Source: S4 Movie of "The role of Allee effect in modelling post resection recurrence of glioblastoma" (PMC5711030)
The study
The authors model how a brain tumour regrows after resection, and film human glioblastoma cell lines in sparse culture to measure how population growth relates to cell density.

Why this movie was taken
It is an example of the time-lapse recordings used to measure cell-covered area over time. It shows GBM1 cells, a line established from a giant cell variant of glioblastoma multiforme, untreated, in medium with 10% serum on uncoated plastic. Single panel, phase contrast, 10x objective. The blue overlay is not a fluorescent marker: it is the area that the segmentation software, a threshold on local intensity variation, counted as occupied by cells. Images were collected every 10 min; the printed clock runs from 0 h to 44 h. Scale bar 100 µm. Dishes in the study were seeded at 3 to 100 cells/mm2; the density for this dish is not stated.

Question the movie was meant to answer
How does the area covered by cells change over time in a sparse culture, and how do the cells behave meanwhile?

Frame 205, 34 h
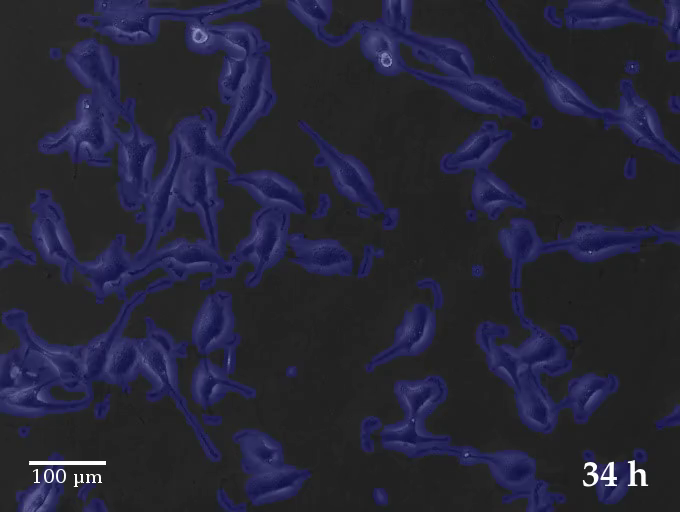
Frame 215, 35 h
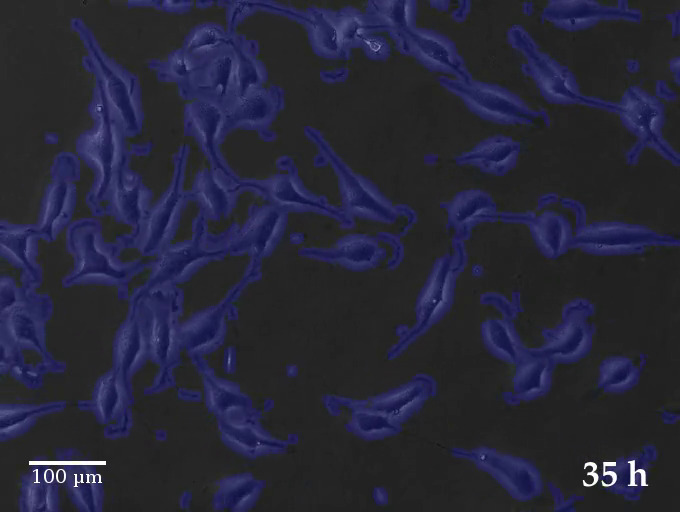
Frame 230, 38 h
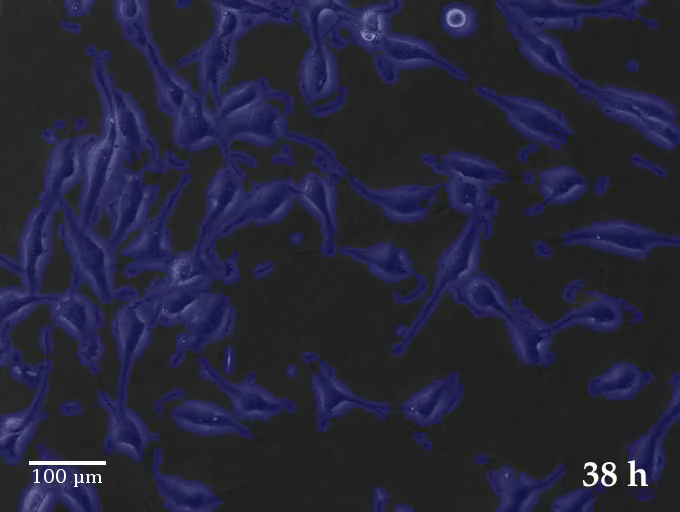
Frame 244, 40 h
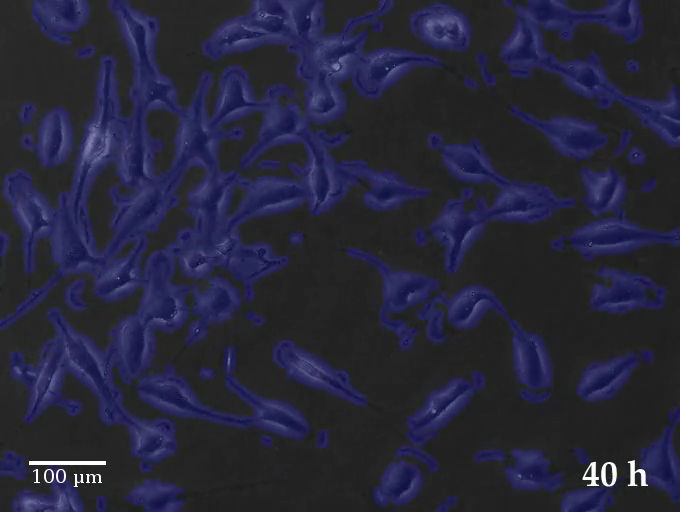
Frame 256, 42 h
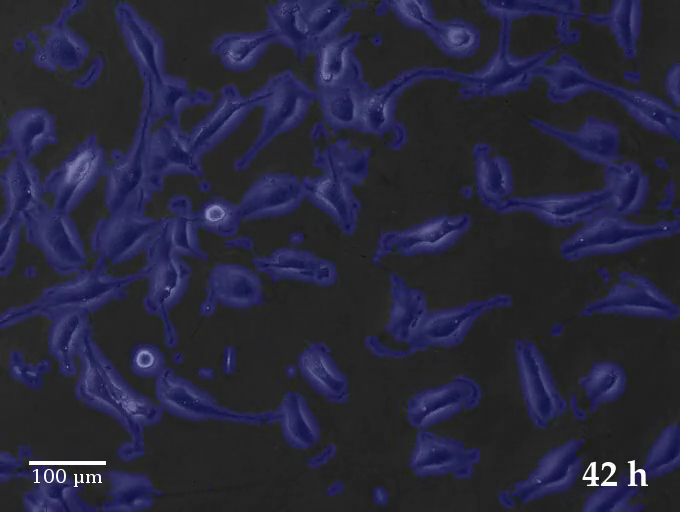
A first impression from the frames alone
A collapsed daughter cell appears to persist as a bright ball that neighbours gather in and keep for about 10 h. Frames: one daughter of the top-centre division collapses at about 34 h and shrinks to a small bright body on a thread. Across the sheets a bright body can be followed near that place (frames 205, 215, 223, 231). From about frame 239 a small bright ball lies among the spread cells of the upper cluster and stays with them to frame 270, neither respreading nor floating off. Established knowledge: tumour cells can engulf dying or living neighbours (efferocytosis, entosis). Inference: the cluster has captured or engulfed the collapsed cell and digests it slowly, possibly a sister or close kin. A corpse merely stuck on top, or a break in identity between frames 231 and 239, is possible. If real, loss is hidden, because the mask counts the body within the cluster.

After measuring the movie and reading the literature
Tumour cell picks up and carries a corpse
In one tracked case, a newly divided brain tumour cell seems to have died, and about 3.5 hours later a neighbour that was not its sister picked up the shrunken remains and carried them at its edge for at least six hours; whether it swallowed them cannot be seen.

Two limits come first. This is one event (1 of 1 followed), and the tests that would show engulfment or death (membrane label, z-stack, pH dye, annexin V) cannot be run on this movie. A size test that I could run went against digestion.

The first reader saw a collapsed daughter persist as a bright ball that neighbours gather in, and feared that two bodies had been confused between frames 231 and 239. Frame-by-frame tracking removes that fear: it is one body from 203 to 270, about 11 h.

The mother divides at frame 194 and both daughters spread. The lower one then collapses within one 10 min step, is drawn to its sister, becomes irregular and ends as a small ring on a thread. The sister leaves. About 3.5 h after the collapse, a different cell arrives from the top. The ring becomes a crescent against it, and about 1.5 h later a compact ball.

From then on the ball goes where that cell goes: 50 px (65 µm) net in 6 h, against 13 px before contact, always 11-20 px from the host centre. Its steps follow the host's optical flow (mean r 0.66); none of 31 time shifts and none of 91 distant patches does as well. Host positions were set by eye, so this supports rather than proves the link. Stage drift is nil.

So one cell, not a cluster and not the sister, captures and carries the remains. How it holds them is untested. Crescent and compaction suit a phagocytic cup. Against it, the ball never leaves the margin, no vacuole is resolved, its bright area is larger after contact than before and does not fall steadily, and in the last frames it sits at or beyond the host's corner. Small bodies are also carried in two other places in S4 and in U87, some on thin processes. I now hold external attachment slightly more likely than engulfment. Entosis is unlikely, since the body had collapsed before the host came.

Hidden loss is a weak point: the mask covers the corpse before capture as well as after.

The source paper treats death only within net growth and shows no such event; its only culture figure, Fig 2, was viewed. The nearest paper opened shows astrocytes gathering and ingesting dead cells with proof of enclosure. What is left as new is one glioblastoma case without that proof: well tracked, ordinary in kind, modest in interest.

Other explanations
1. Engulfment of the corpse (efferocytosis): about 35%. For: cup-like crescent at 224-232, compact ball from 234-236, retention through host shape changes. Against: marginal position throughout, no vacuole, area not falling steadily, possible exposure at the end. Lowered after a check.
2. Still living, poorly attached daughter: about 5%. For: no death marker. Against: no respreading in 11 h.
3. Entosis of a live cell: about 3%. Against: it had collapsed 3.5 h before contact, and the host came to it.
4. Identity break, ball from another cell: about 2%. Against: continuous frame-by-frame track.
Also not supported: uptake by the sister (it leaves) or gathering by several neighbours (1 cell makes the capture). Wider kinship of host and corpse is untested.

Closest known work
Nearest: PMC3312890 (opened in part). Time-lapse of mouse astrocytes whose processes adhere to dead cells, gather them and engulf them; corpses that look merely attached were found ingested by confocal and EM, and ingested material is stored rather than degraded. Same: a glial-type cell gathers and keeps a corpse. Left as new: a human glioblastoma line, one spontaneous death after division, a migrating host; but enclosure is proven there and not here.
PMC6695441 (opened in part): 21 normal cell lines phagocytose; says cancers including medulloblastoma do too. Added dead cells; no glioblastoma in the passages read.
PMC7864402 (opened in part): normal lines engulf added homotypic necrotic cells in 1-4 h.
PMC4609350 (opened in part): homotypic cell-in-cell in carcinoma tissue, hardly any inner cells apoptotic.
PMC11119757 (opened in part): glioblastoma phagocytosis review; passages read concern macrophages and microglia as eaters.
Abstract only, not opened: PMC12229499 (macrophage efferocytosis in glioblastoma); PMC5505699 (mitotic entosis).

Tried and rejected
Automatic darkest-soma host tracking jumped cells. Bright-body searches in S4 and S3 returned mostly mitoses, rounded live cells and vesicles, so no corpse count or capture frequency is given. My earlier use of size loss as support for engulfment is withdrawn: it fails the threshold sweep. Hidden loss: the mask covers 98-100% of pixels round the body before and after capture, so capture does not newly hide it.

